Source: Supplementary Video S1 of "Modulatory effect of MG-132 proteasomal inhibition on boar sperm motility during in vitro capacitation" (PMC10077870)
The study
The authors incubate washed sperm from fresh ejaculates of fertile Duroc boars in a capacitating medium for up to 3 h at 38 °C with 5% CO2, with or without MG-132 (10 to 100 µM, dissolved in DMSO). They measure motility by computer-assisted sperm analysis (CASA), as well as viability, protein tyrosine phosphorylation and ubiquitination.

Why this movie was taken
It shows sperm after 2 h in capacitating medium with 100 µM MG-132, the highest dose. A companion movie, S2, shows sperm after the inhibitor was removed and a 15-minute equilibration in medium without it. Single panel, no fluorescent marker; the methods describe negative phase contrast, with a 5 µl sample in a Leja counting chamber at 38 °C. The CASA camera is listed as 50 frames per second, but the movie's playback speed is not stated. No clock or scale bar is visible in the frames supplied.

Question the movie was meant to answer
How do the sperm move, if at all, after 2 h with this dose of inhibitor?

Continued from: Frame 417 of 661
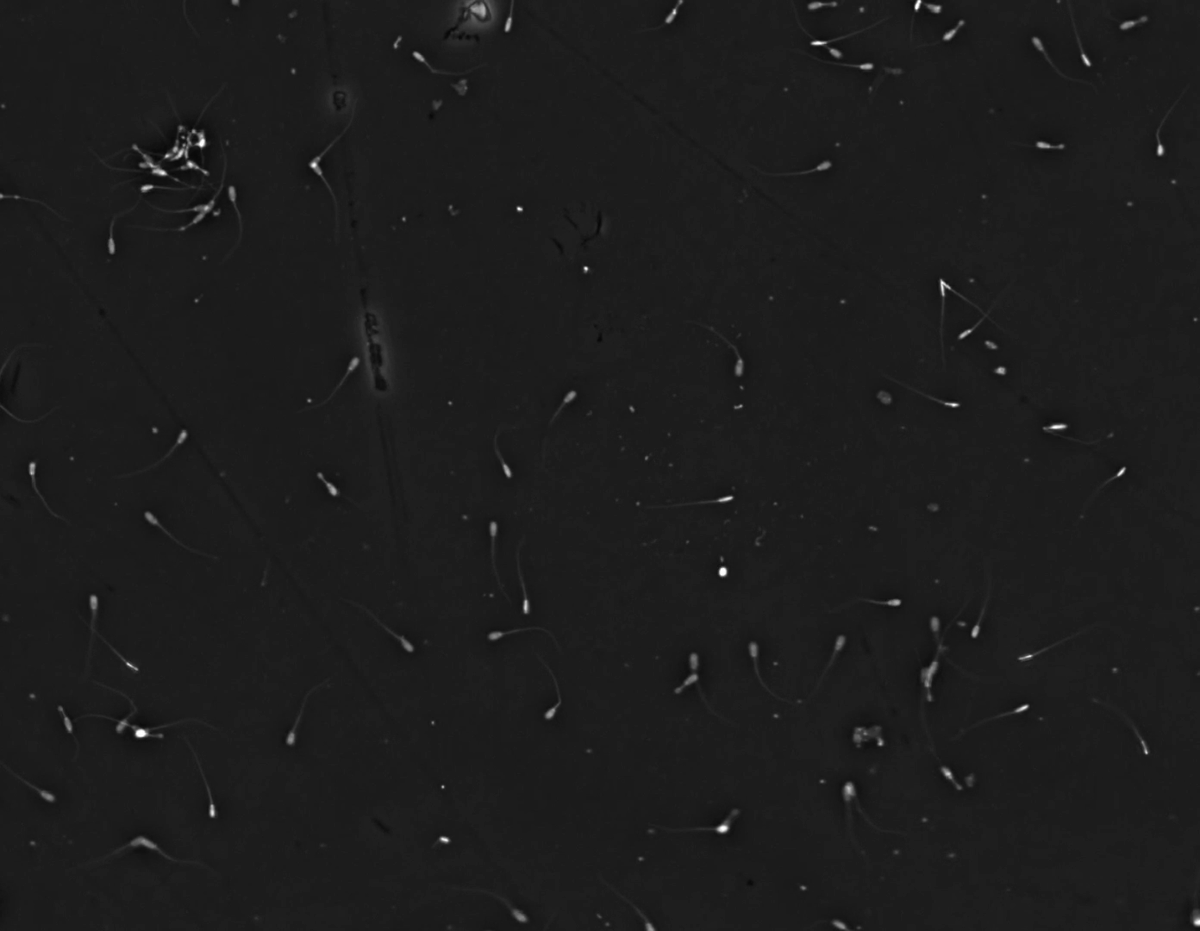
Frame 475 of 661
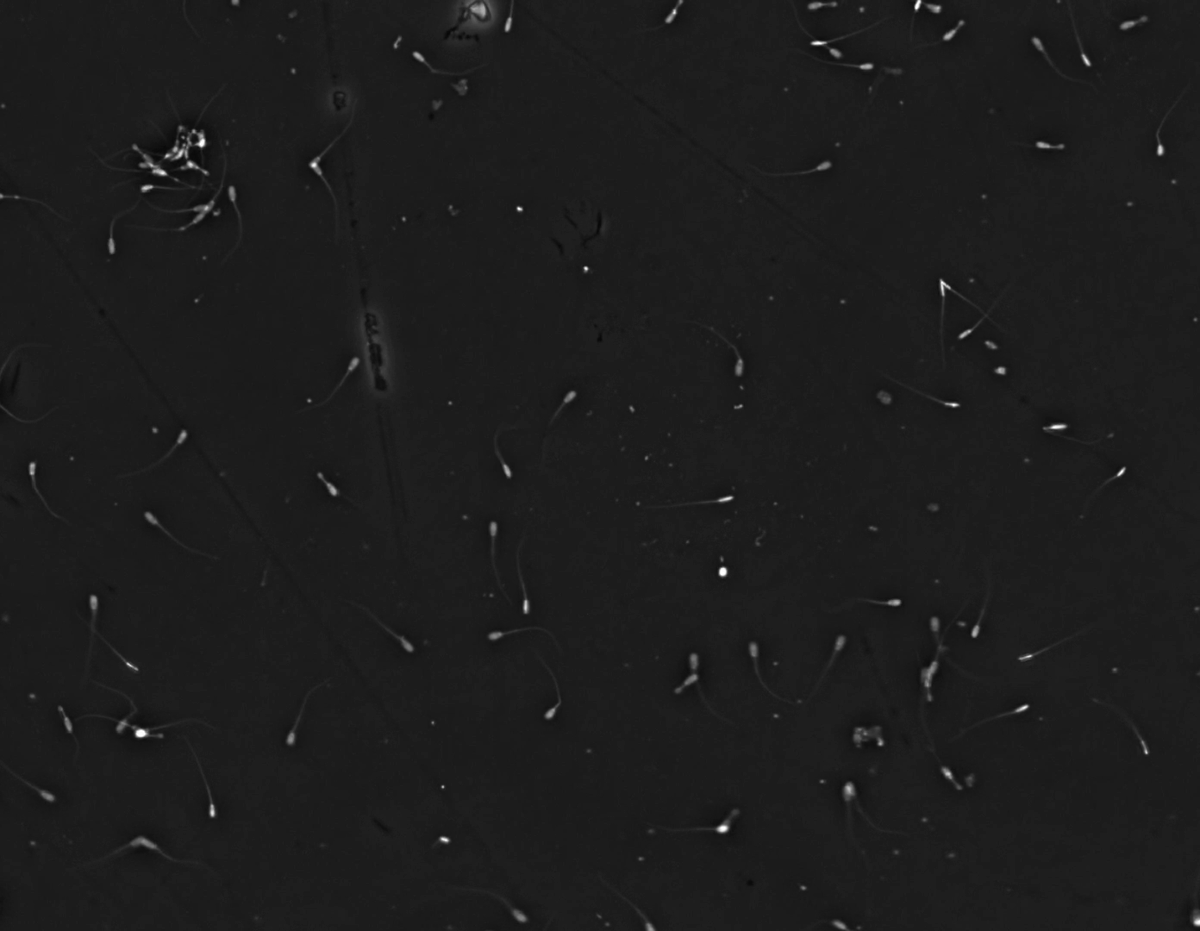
The sperm population is unchanged. Active and quiescent cells at frame 475 match frame 417 in head tilts and tail bends, and the active cells reset together between frames 461 and 463. This is one more pass through the same 58-frame excerpt, so it adds no evidence about endurance, recovery or decline.

The quiescent majority's posture gives a weak clue. Their flagella are mostly nearly straight or held in a single gentle arc, with few showing the successive opposing bends of a travelling wave. In other sperm, sudden ATP loss can lock dynein in rigor and preserve such waves, so their scarcity here suggests that most tails did not lock in mid-beat. It does not show that they are dead or exhausted: the lower-left sperm rests in the same kind of arc for most of each pass and then bends, and the lower swimmer rests nearly straight just after beating. Pausing, slow ATP depletion and death could all leave such tails. The few sharply folded sperm hold their folds too, which could reflect pre-existing tail defects or damage in the medium as easily as the inhibitor.

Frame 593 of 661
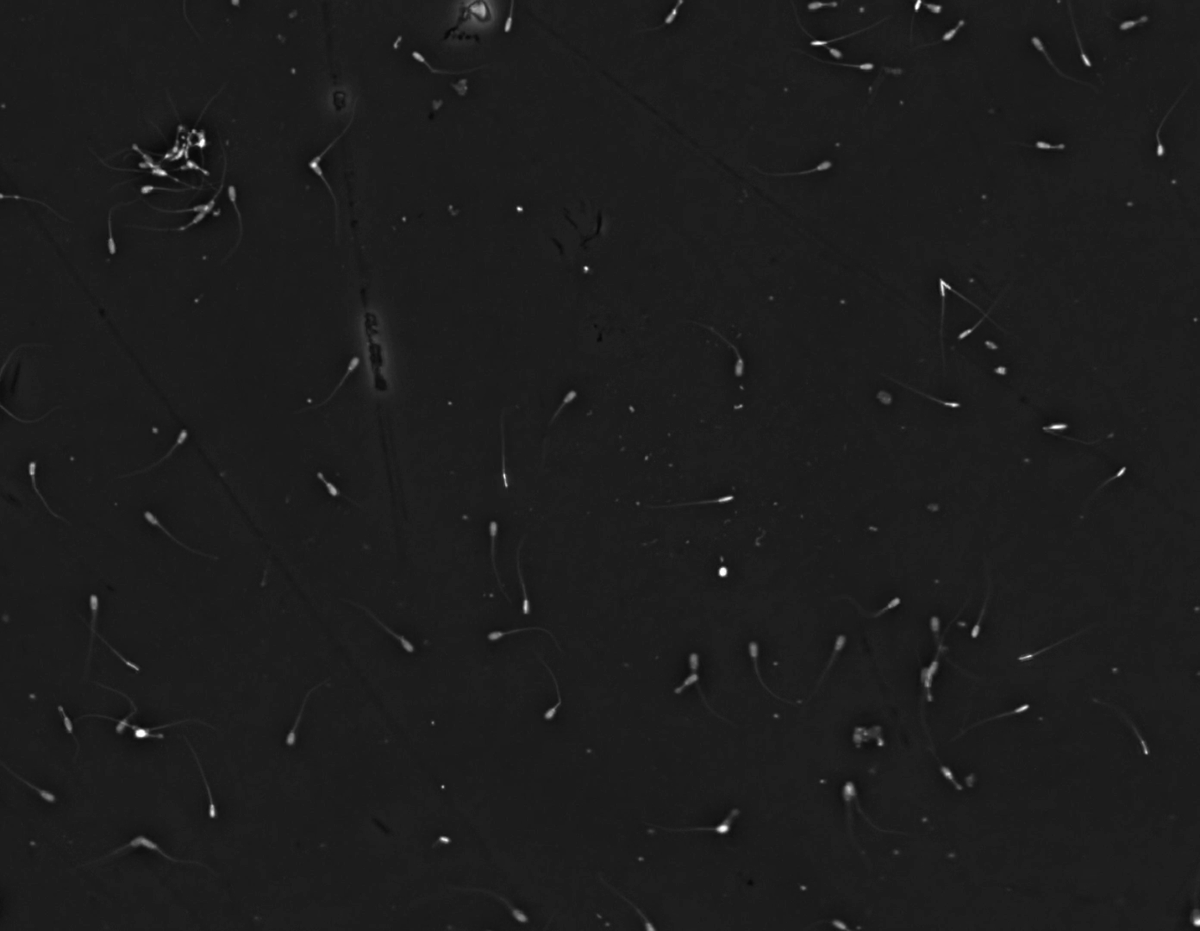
The sperm population is unchanged: a few cells beat, the quiescent majority keeps its places and tail shapes, and frame 593 nearly repeats frame 535, another pass through the loop. Frames 475 and 593, however, show consecutive images of the repeat. In that short step the central swimmer's flagellum goes from curved to nearly straight as its head turns edge-on, and the lower swimmer's gently curved tail bends deeply and its head swings aside. Dynein therefore reshapes these tails quickly. The pauses are real as well: the lower swimmer's tail then stays unchanged from about frame 560 to 579, so these cells alternate fast bending with rest.

From about frames 549 to 579 the swimmer passes against the motionless sperm's head without visibly displacing it. A free cell that close would probably be nudged, so the quiescent one may be stuck to the glass, unless they lie at different depths. Its unbending tail still suggests an inactive axoneme, and only a drug-free comparison, such as S2, could suggest whether that state is reversible.

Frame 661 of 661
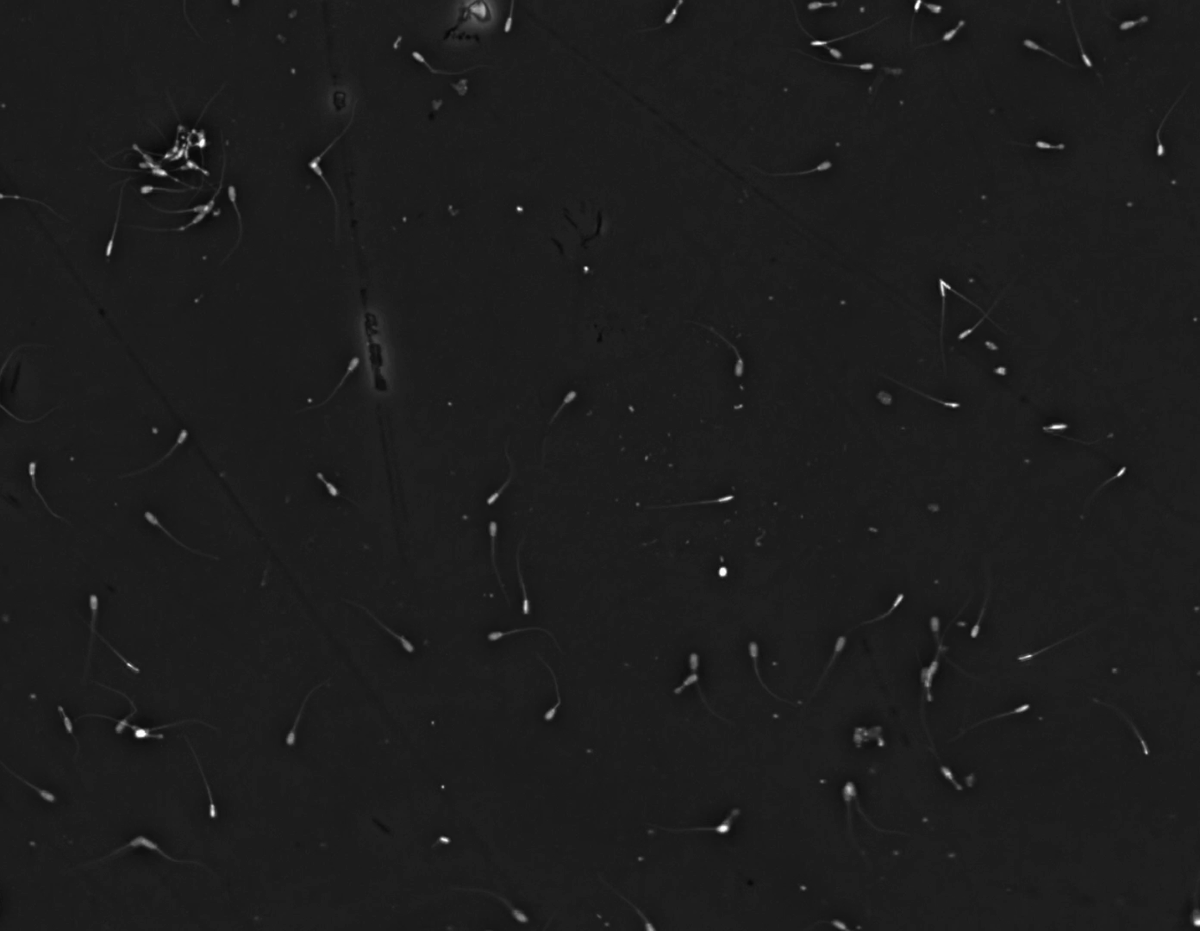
The sperm end the clip as they began, a few beating flagella among a quiescent majority: frame 661 matches 601, and the active cells reset once more between frames 637 and 639. The central swimmer advances onto the still head and past it until about frame 621, then gains almost nothing, its tail nearly unbending before it beats again just ahead of the reset. The lower swimmer stops beating altogether at about frame 618, its tail nearly straight. Over the same stretch the sperm beside the debris and the one at the upper edge keep beating, and the lower-left cell starts. The stalls are therefore not a change in the recording's timing, but because these are the same strokes replayed, they cannot show fatigue.

The movie's answer is that, after 2 h in 100 µM MG-132, most sperm barely move, about three make progress and a couple bend in place, some of them with pauses. Those cells retain working dynein and ATP. With no untreated sample shown, this is low motility and not a proven loss. Proteasome block disturbing the signalling or energy supply behind the beat is plausible, but off-target protease inhibition, DMSO or cell death could contribute.

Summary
Boar sperm swim when ATP-fuelled dynein slides the axoneme's microtubules and bends the flagellum. In this sample, roughly five of some sixty visible sperm do this, while the rest keep their places and tail shapes. Two more heads wobble slightly without a clear tail stroke.

Between frames 1 and 45, the central swimmer rolls and veers head-first to a motionless sperm's head, slips alongside it and almost stops bending, then beats again by about frame 48. The sperm beside the debris cluster and one lower in the field also advance. The lower one stops abruptly at about frame 34 and holds a nearly straight tail. One cell at the upper edge bends while turning almost in place, and one at lower left, still until then, bends suddenly at about frame 37.

Between frames 53 and 55 the active cells jump back together, and the same track recurs about eleven times, so the file is a loop of sixty distinct images in roughly 58 frames. It cannot show endurance, recovery or decline.

The images change nearly every frame. Tails go from straight to bent within one or two images, so the beat is fast, while the stops last through many consecutive images and are real. If the images were taken at 50 per second, the central cell first makes roughly 60 to 70 µm/s, but that interval is not stated for this file.

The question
The movie answers this partly. If it is S1, after 2 h in 100 µM MG-132 most sperm do not visibly swim or beat, about three progress while rolling or veering, and two mainly bend in place. Frames 1 to 53 show this best, and frame 661 shows only another pass.

Motility is low but not abolished, so some axonemes still have ATP and working dynein. In the companion S2, after removal of the drug, the field is far livelier: about half of some 120 single heads move steadily, and about seven in ten move at some point, against about one in twelve and one in seven here. That fits a largely reversible arrest and argues against most cells being dead. These are different fields, however, some heads may be jostled by neighbours, and handling or fresh medium could have helped. Neither movie shows an untreated or DMSO-only sample, so the effect cannot be pinned on MG-132 or the proteasome. One short excerpt from one field may not represent the sample, and a quiescent cell cannot be told from a dead one.

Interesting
1. The split between beating and still sperm is not fixed: within one pass of the loop one flagellum stops, another starts, and a third pauses and resumes. Many still cells could be between bouts, which would fit a signal or energy supply close to a threshold. The switching is clear here, its cause is unknown. Longer recordings, with viability and mitochondrial potential scored in the same cells and DMSO controls, would test it.

2. The sperm show little head-to-head agglutination here, but after drug removal S2 shows several star-shaped clusters with heads together and tails radiating. Boar sperm agglutination is well described (PMC7463926). The inhibitor might block a surface change, but still cells also collide less, and washing could promote clumping. I am confident of the difference between the two fields, not of a drug effect. Agglutination could be counted across doses, with gentle mixing so that still cells meet.

3. A few sperm are sharply folded and keep their folds, while most still tails are nearly straight or gently arced. Two cells that beat in this clip also rest in those relaxed shapes, so a relaxed tail does not mean a dead axoneme. Folds could be pre-existing defects, osmotic damage or drug effects. Confidence is low. Folds could be counted before and after treatment, and demembranated sperm given ATP and cAMP to test whether still axonemes can beat.

